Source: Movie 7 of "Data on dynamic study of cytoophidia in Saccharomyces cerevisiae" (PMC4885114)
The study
Cytoophidia are filamentous structures formed by certain metabolic enzymes. The authors film living budding yeast, each strain expressing one of six filament-forming proteins fused to GFP, track the fluorescent structures and analyse their motion by mean squared displacement.

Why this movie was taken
It is a close-up example of a single tracked cytoophidium of Glt1p (glutamate synthase) tagged with GFP, shown in greyscale (brighter means more Glt1p-GFP). Cells were at stationary stage, diluted in PBS in a single layer on a glass-bottom dish, and imaged at room temperature on a laser-scanning confocal microscope (63X objective). The coloured line is the trajectory drawn by the ImageJ plugin Particle Tracker; the paper does not explain its individual colours. Frames are 1.29 s apart, with a clock printed from 256.71 to 295.41 s, about 39 s cut from a 10 min recording; playback is 2 frames/s. Pixel size 0.162 µm, so the image looks coarse. Scale bar 1 µm. Cell outlines are not marked.

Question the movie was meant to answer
Does a single Glt1p cytoophidium move in a living yeast cell, and if so how far, how quickly and along what kind of path?

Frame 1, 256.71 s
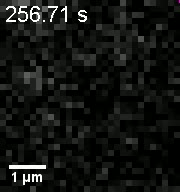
The system is the cytoplasm of a stationary-stage budding yeast cell, where the enzyme Glt1p can gather into a cytoophidium. Glt1p is known to use NADH to convert glutamine and 2-oxoglutarate into two glutamates, linking nitrogen assimilation to carbon metabolism. In GFP-tagged strains Glt1p filaments become commoner toward stationary phase [PMC4920916], but with a monomeric tag they were rarer and not induced by starvation [PMC11751279], so the tag may promote them. Yeast cytoophidia as a group sub-diffuse rather than being hauled [PMC4920916]. Starved cytoplasm can acidify and stiffen [PMC4850707], which would restrict large particles.

Over the minutes before this clip, in the uncropped recording, diffuse Glt1p-GFP outlines a cell about 3.5 µm across around a dark, round zone about 1.5 µm wide, probably a vacuole or nucleus that excludes the enzyme. A cytoophidium can therefore occupy only the ring of cytoplasm between this organelle and the cell surface.

At this moment a faint Glt1p-GFP patch lies at the outer edge of that ring, weak but brighter than anything else in the cell. It is probably a cytoophidium lying near the cell cortex and mostly out of the focal plane, so its faintness doesn't show that Glt1p is disassembled. The stronger diffuse signal at the field's edge belongs to an adjoining rounded cell or bud.

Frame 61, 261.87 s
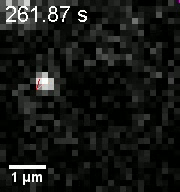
The Glt1p cytoophidium has come into clear view near the cell's outer edge, and it is jostling in place rather than travelling. Over about 5 s its signal flickers, doubling at first, fading and spreading at 259.29 s, then recovering, before it becomes a compact bright spot about 0.5 µm across at 261.87 s, some three times its starting brightness. Its steps are about 0.3 µm or less, only one or two pixels and so hard to separate from localisation error while the signal was dim.

A jump in brightness this fast is probably not enzyme assembly; more likely the existing structure moved into the focal plane or tilted within it. Stationary Glt1p structures in other cells of the uncropped recording keep steady brightness and position, so a shift of focus or of the whole sample does not explain it. In its last step the structure also slips about 0.3 µm inward from the cortex.

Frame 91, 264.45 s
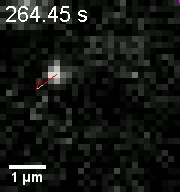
The Glt1p cytoophidium has now left the spot where it was jostling, moving roughly 0.4 µm farther from the cell's edge in 2.6 s, about two to three pixels and so more convincing than the earlier jitter. Its signal dims by about 40% at 263.16 s, then largely recovers at 264.45 s as a narrow streak about 0.6 µm long. A short filament tipping out of the focal plane and rotating back would probably look like this, though movement during the scan could also distort it.

Stationary Glt1p structures in other cells do not dim at 263.16 s, so a shared focus shift does not explain the flicker. The assembly moves on its own within the cytoplasm, which must be fluid enough here to allow it.

A single displacement like this fits thermal wandering in a crowded cytoplasm and doesn't demonstrate directed transport.

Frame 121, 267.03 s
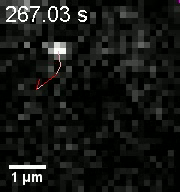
The Glt1p cytoophidium keeps travelling through the cytoplasm, covering another 0.7 µm in 2.6 s in two successive steps of about 0.35 µm. Its path bends and doesn't double back, passing part-way round the dark organelle and then out again toward the cell's edge, about 1.2 µm from the far end of its earlier zigzag. It is therefore not tightly tethered there, and this patch of starved cytoplasm is not rigid at that scale. Structures in neighbouring cells stay put, so drift of the sample is not the cause.

Its signal becomes more compact, with a slight sideways tail instead of the earlier lengthwise streak. The filament has probably turned and settled nearer the focal plane; Glt1p recruitment is less likely this quickly.

A few steps in a similar direction can still arise by chance in thermal wandering. Drag by a moving organelle or the cytoskeleton is also possible, but nothing here labels either.

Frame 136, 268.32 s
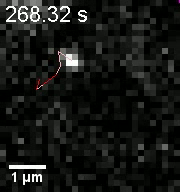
The Glt1p cytoophidium keeps moving but abruptly changes course, turning through roughly 130–145° and covering about 0.45 µm in one 1.29 s step. That is at least as long as its recent steps, so it has changed heading without slowing measurably. The step carries it from the cell's edge back toward the dark organelle, and its distance from the zigzag stays about 1.2 µm. Such a turn weakens the idea of steady haulage along one straight cytoskeletal track and fits thermal wandering better; a collision with the cell cortex, a switch of track or a push from a moving organelle could also produce it.

The cytoophidium stays equally bright through the turn, so it probably remained near the focal plane and the sideways step is well resolved. Its orientation is uncertain at this pixel size. Structures in neighbouring cells do not follow the turn, which rules against drift of the sample.

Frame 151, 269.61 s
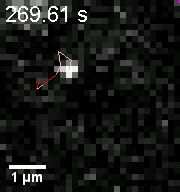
The Glt1p cytoophidium turns again and begins to loop back on itself, moving about 0.3 µm in 1.29 s, roughly opposite to its run before the last turn. It now lies only about 0.35 µm from its position at 264.45 s, although it has covered some 1.3 µm of path in the 5 s since then. Steps stay similar in length while the heading keeps changing, which further weakens sustained haulage along one track. Thermal wandering in crowded cytoplasm explains this most simply. A loose cage of organelles or a flexible tether could also send it back, but one loop cannot separate these from chance.

The cytoophidium remains bright, so it probably stays near the focal plane. A sideways extension has reappeared, making it about 0.5–0.6 µm wide. The filament has probably rotated as it moved, although motion during the scan could smear it; growth by new Glt1p is less likely in one interval.

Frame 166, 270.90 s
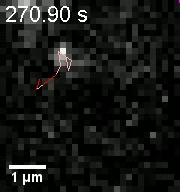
The Glt1p cytoophidium reverses again, retracing its last step and ending between its two positions before that. The tracked centre moves about 0.4 µm in 1.29 s, but the brightest point moves nearer 0.6 µm, so the shape change makes the step length uncertain. Its last four positions all lie within about 0.6 µm, although the path linking them is about 1.1 µm. This strengthens the case for local wandering, perhaps in the cytoplasm between the dark organelle and the cell's edge, over haulage. Three steps are too few to establish confinement.

The cytoophidium's bright area shrinks to one bright end with a dimmer body and a faint fringe, yet its total signal falls by less than a tenth. Glt1p is therefore being spread over a longer outline rather than lost, as expected if the filament tilts or rotates, although movement during the scan could also smear it. Structures in neighbouring cells stay in place, so neither sample drift nor a focus shift is needed.

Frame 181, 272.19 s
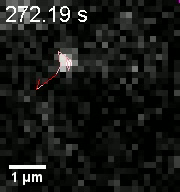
The Glt1p cytoophidium stays in the small area it has been circling, and its signal rises about a quarter within 1.29 s. Its bright part widens again to about 0.5 µm long and 0.3–0.5 µm across, with a dimmer shoulder. Such quick recovery supports the earlier reading that the structure had tilted or left focus rather than lost Glt1p.

The cytoophidium shifts back toward its recent loop by only about 0.2 µm, roughly one pixel and partly a product of its changing shape, so this step may be little more than rotation. Its last five positions now fit within about 0.6 µm, which makes a loose pocket or flexible tether somewhat more plausible, though unbiased wandering can also linger like this.

Stationary Glt1p structures in other cells keep their brightness as this one brightens, so a shared focus shift is unlikely and the change belongs to this structure.

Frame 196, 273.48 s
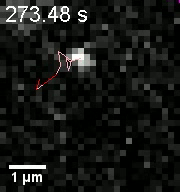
The Glt1p cytoophidium leaves the small area it had been circling, moving about 0.4 µm in 1.29 s. The step runs along the side of the dark organelle, keeping much the same distance from it, so the structure is sliding through the surrounding ring of cytoplasm. It now lies about 1.5 µm from the far end of its early zigzag, the farthest so far. This weakens the case for the pocket or tether I suggested: if either exists, it is loose enough to let the structure out. A wandering particle would naturally linger and then move on, and the step is no longer than earlier ones, so nothing yet calls for a motor or haulage.

The cytoophidium stays bright, now with one intense end and a dimmer body slanting away from it. The filament has probably rotated as it moved, remaining near the focal plane, though motion during the scan could also shape it. Structures in neighbouring cells stay in place, making sample drift unlikely.

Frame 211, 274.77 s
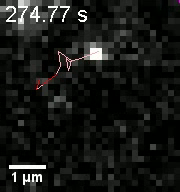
The Glt1p cytoophidium keeps heading away from the area it had circled, its second step in nearly the same direction. It moves about 0.45 µm in 1.29 s, one of its longest steps, still skirting the dark organelle. The structure now lies about 1.9 µm from the far end of its early zigzag, further weakening the pocket or tether idea.

Two aligned steps could still arise by chance, or a moving organelle could push it along. In other work, yeast grown for seven days reorganise actin into dense, non-polarised actin bodies [PMC2440520], though in stationary cultures these form mainly in the non-quiescent cells [PMC5349021]. Actin is not labelled here, so myosin haulage cannot be excluded on that ground.

The slanting dimmer body has shrunk to a compact core about 0.3 µm across with a faint surround, while total signal barely changes. The filament has probably turned more end-on to the viewer rather than shed Glt1p. Structures in neighbouring cells do not follow, which again argues against sample drift.

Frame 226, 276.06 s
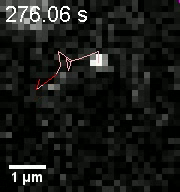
The Glt1p cytoophidium breaks off its outward run after only two aligned steps, turning by roughly 90–110°. It moves about 0.25 µm, little more than one pixel, so the turn is better supported than the step length. The step brings it in toward the dark organelle, still about 1.8 µm from the far end of its early zigzag and with no return to the area it circled, so a tight tether there remains unlikely. Such a short run suits chance alignment in thermal wandering, or a brief push from an unseen organelle, better than sustained haulage.

The cytoophidium stays bright but less evenly compact, gaining a dimmer fringe on its outer side. The filament has probably rotated or tilted slightly near the focal plane. Structures in neighbouring cells shift by less than 0.1 µm, so sample drift is a poor explanation even for so small a move.

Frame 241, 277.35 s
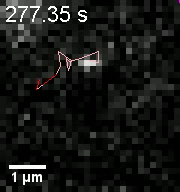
The Glt1p cytoophidium turns again, by roughly a right angle, and starts back along the flank of the dark organelle toward the area it had circled. It moves about 0.25 µm in 1.29 s, only one or two pixels. The structure now lies about 1.6 µm from the far end of its early zigzag and about 0.6 µm from its 272.19 s position. Over three steps it has gone out, across and partway back, as a thermally wandering particle could; a loose tether or the organelle and cell surface around it could also turn it back, but one partial return cannot distinguish these.

The compact core is now a slightly dimmer streak about 0.5–0.6 µm long with a short side extension. The filament has probably rotated to lie more nearly in the focal plane, though movement during the scan could also stretch it. Structures in neighbouring cells stay in place, so sample drift contributes little.

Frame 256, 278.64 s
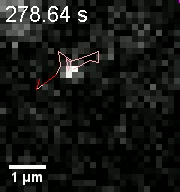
The Glt1p cytoophidium completes its return along the organelle's flank, arriving back at the edge of the area it circled earlier. It moves about 0.55 µm in 1.29 s, so this step, among its longest, is well supported; it bends only slightly from the last heading. The structure has followed roughly 1.9 µm of path since 272.19 s but ends only about 0.25 µm from where it was then. This somewhat revives the idea of a loose pocket or flexible tether, which the outward run had weakened. A thermally wandering particle can also revisit old ground, and two aligned steps don't require a motor.

The earlier streak is now a brighter, bent compact spot about 0.3 µm across with a dim fringe. The filament has probably turned more end-on or settled nearer focus; new Glt1p recruitment is unlikely this fast. Structures in neighbouring cells do not shift with it, so sample drift cannot explain this step.

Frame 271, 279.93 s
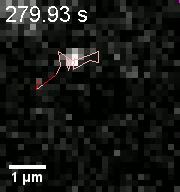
The Glt1p cytoophidium moves back inside the area it circled earlier, turning by roughly 120° away from the dark organelle and ending its two-step return run. It moves about 0.35 µm in 1.29 s, about two pixels. After some 2.2 µm of path since 272.19 s, the structure lies within about 0.2 µm of where it was then. This second stay keeps a loose pocket or flexible tether plausible, but thermal wandering in two dimensions also revisits old ground often, so a cage is still not shown. Another sharp turn does argue further against sustained haulage.

The bent compact spot is now a straighter streak about 0.5 µm long with a dimmer flank, its total signal hardly changed. The filament has probably rotated to lie more nearly in the focal plane, though its long axis follows the step, so motion during the scan could also stretch it.

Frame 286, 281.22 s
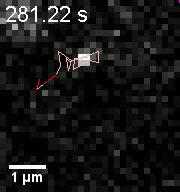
The Glt1p cytoophidium leaves the area it had circled again, turning by roughly 80° onto nearly the same ground as its earlier outward run beside the organelle. It moves about 0.35 µm in 1.29 s, roughly two pixels, so the move is fairly well supported. Its second stay was therefore short, and any pocket or tether must span the wider region it now revisits.

If thermal motion drives this, typical steps of 0.3–0.4 µm imply a diffusion coefficient of very roughly 0.02 µm²/s. That is tens of times slower than expected for a similar-sized particle in water, as crowded cytoplasm would produce, though localisation error and shape changes make this only a rough guide. It is not slower than the roughly 0.013 µm²/s reported for mRNA particles in glucose-starved yeast [PMC4811765], so this cytoplasm is far from arrested.

The streak has become a compact bright block about 0.3 µm across, so the filament has probably turned more end-on. Structures in neighbouring cells do not follow its step.

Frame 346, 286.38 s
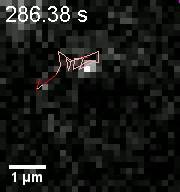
The Glt1p cytoophidium dims without disappearing while it makes a short trip back toward the area it circled and out again. Over three steps (about 3.9 s) its signal falls to roughly 60% of its former level, dimmest at 285.09 s but still well above anything else in the cell, and within one more 1.29 s step it recovers as a bright end with a dimmer body. That is too fast for disassembly and reassembly to be likely. Stationary Glt1p structures in other cells do not dim with it, so this structure itself probably tilted or moved out of the focal plane.

While dim, it slips about 0.4 µm back toward its old ground by 283.80 s, within 0.2 µm of where it was at 272.19 s, and then returns outward past its starting point, in steps of about 0.2–0.25 µm. The net shift is only about 0.25 µm in 5.2 s, against roughly 0.6 µm expected from my free-diffusion estimate. Loose caging thus remains plausible, but one interval cannot exclude chance.

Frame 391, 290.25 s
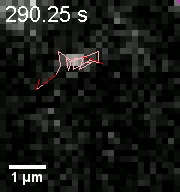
The Glt1p cytoophidium drifts back into the area it circled earlier, beginning another stay there. It shifts only about 0.1 µm at first, then about 0.2 µm in each of the last two 1.29 s steps, ending roughly 0.4 µm from where it was. At my rough diffusion estimate, free wandering would typically carry it about 1.2 µm over the 18 s since 272.19 s, yet it lies only about 0.2 µm from its position then, so this return adds some support for a loose cage or flexible tether. Judging at a moment of return exaggerates that support, however. The dark organelle on one side and the cell surface on the other would supply such a cage.

The bright end disappears in the first step, leaving a dimmer patch, now about 0.5 by 0.3 µm, but the total signal is unchanged at the end. Glt1p has therefore been redistributed over the outline rather than lost, probably as the filament tilted or turned.

The track's newest stretch runs about 0.4 µm the opposite way to a place where no structure is visible, so it does not record this position. Structures in neighbouring cells stay in place, so sample drift is not behind the return.

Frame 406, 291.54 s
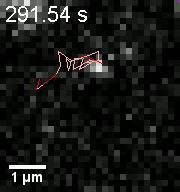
The Glt1p cytoophidium leaves that stay after little more than a second, crossing about 0.65 µm along the organelle's flank to the outer end of its explored range. This is its largest single-step shift, roughly twice the typical step. At my rough diffusion estimate such a jump is uncommon but not surprising among some 25 steps, so it doesn't require a motor; a push from an unseen organelle is also possible. The structure is no farther from its early zigzag than at 274.77 s, so a loose cage about 1 µm long remains possible, but a tight one does not.

The dim patch has become one very bright point with dimmer flanks, with little change in total signal, probably because the filament tilted or re-entered focus, which could exaggerate the step. Stationary Glt1p structures in other cells do not brighten with it.

The track, which hasn't lengthened, already ended close to this position, so its last stretch probably bridged ahead to this detection.

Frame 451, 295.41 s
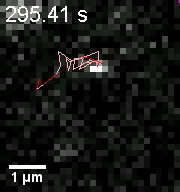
The Glt1p cytoophidium now barely wanders sideways, but it drops out of view and returns at the outer end of its explored range, close beside the dark organelle. Its signal forms a compact block about 0.3 µm across at 292.83 s, falls almost to noise at 294.12 s, and is back at 295.41 s as a bright, short streak within about 0.15 µm of its former place. It probably dipped out of the focal plane or tilted, since disassembly and rebuilding within 2.6 s are unlikely. Stationary Glt1p structures in other cells stay bright during the gap, so a shared focus shift does not explain this loss.

Free diffusion at my rough estimate would typically carry it about 0.55 µm in 3.9 s, so the small net shift hints at slowing or caging, but chance remains possible.

Overall, the cytoophidium moves: from the cell's edge it has shifted inward and part-way round the organelle, ending roughly 1.75 µm from its early zigzag. Steps were typically 0.3–0.4 µm up to 281.22 s and nearer 0.2 µm afterwards, with many reversals. That suits thermal wandering in a narrow layer of cytoplasm better than sustained haulage, though vertical movement is unmeasured.

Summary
Glt1p makes glutamate from glutamine and 2-oxoglutarate. In this stationary-stage yeast cell, part of the Glt1p-GFP pool forms one compact or short rod-like cytoophidium, up to about 0.6 µm long. The rest, averaged over time, outlines a cell about 3.5 µm across around a dark round zone about 1.5 µm wide, probably a vacuole or nucleus. The cytoophidium moves in the ring of cytoplasm between this organelle and the cell surface.

A faint patch lay at the cell's edge at 256.71 s and was clear by 261.87 s, probably after entering focus. It left by 264.45 s, then looped back by 269.61 s. It lingered until 272.19 s, ran along the organelle's flank by 274.77 s, returned by 279.93 s and moved out again at 281.22 s. It dimmed to about 60%, without vanishing, while making a short trip back and out by 286.38 s. It drifted back by 290.25 s, jumped outward at 291.54 s, and was lost from view only at 294.12 s before returning at 295.41 s.

Its shape changed repeatedly, probably through rotation and tilting. Quick recoveries make repeated disassembly unlikely. Structures in neighbouring cells stayed within about 0.15 µm and did not dim with it, arguing against sample drift and focus shifts.

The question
Partly answered. The cytoophidium does move: frames 264.45–281.22 s show it best, while bright. Typical steps there are 0.3–0.4 µm per 1.29 s, an apparent speed near 0.3 µm/s; later steps are nearer 0.2 µm apart from one of 0.65 µm. It reaches about 1.9 µm from its early zigzag at 274.77 s and ends about 1.75 µm away.

The path is irregular, with sharp turns at 268.32, 276.06 and 279.93 s. After 269.61 s its mean squared displacement stops growing, staying near 0.2 µm² from about 2.6 to 15 s. That suits thermal wandering, loosely confined, better than sustained directed transport, and agrees with the sub-diffusion reported for yeast cytoophidia [PMC4920916]. Free wandering would look this compact only about 5% of the time, so one short, single-plane track supports confinement without proving it, and cannot settle vertical movement.

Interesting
1. After about 269 s the cytoophidium keeps revisiting a strip about 1 µm long and 0.5 µm wide, lying along the dark organelle. The organelle and the cell surface probably confine it. Moderate confidence in the geometry, low in the organelle's identity. In the full 10 min recording, Glt1p structures appear on different sides of this organelle, so the strip is probably not a permanent cage, if they are the same structure. Test: image vacuole, nucleus and cortex markers with long tracks.

2. Its signal repeatedly fades and recovers within seconds (263.16, 282–286, 294.12 s), while stationary structures in other cells stay bright. It probably tumbles and moves vertically. Moderate confidence. Test: fast volumetric imaging.

3. It remains mobile although the cell is at stationary stage and in PBS. Its rough diffusion coefficient, 0.02 µm²/s, is no lower than that reported for mRNA particles in glucose-starved yeast [PMC4811765], suggesting cytoplasm that is crowded but not solid at this scale. Not every Glt1p cytoophidium is like this: the one in Movie 8, a longer rod, barely moves. High confidence in mobility, low in the value or its energy source. Test: compare passive tracers and cytoophidia of different lengths with cytosolic pH, after energy depletion and after actin disruption.

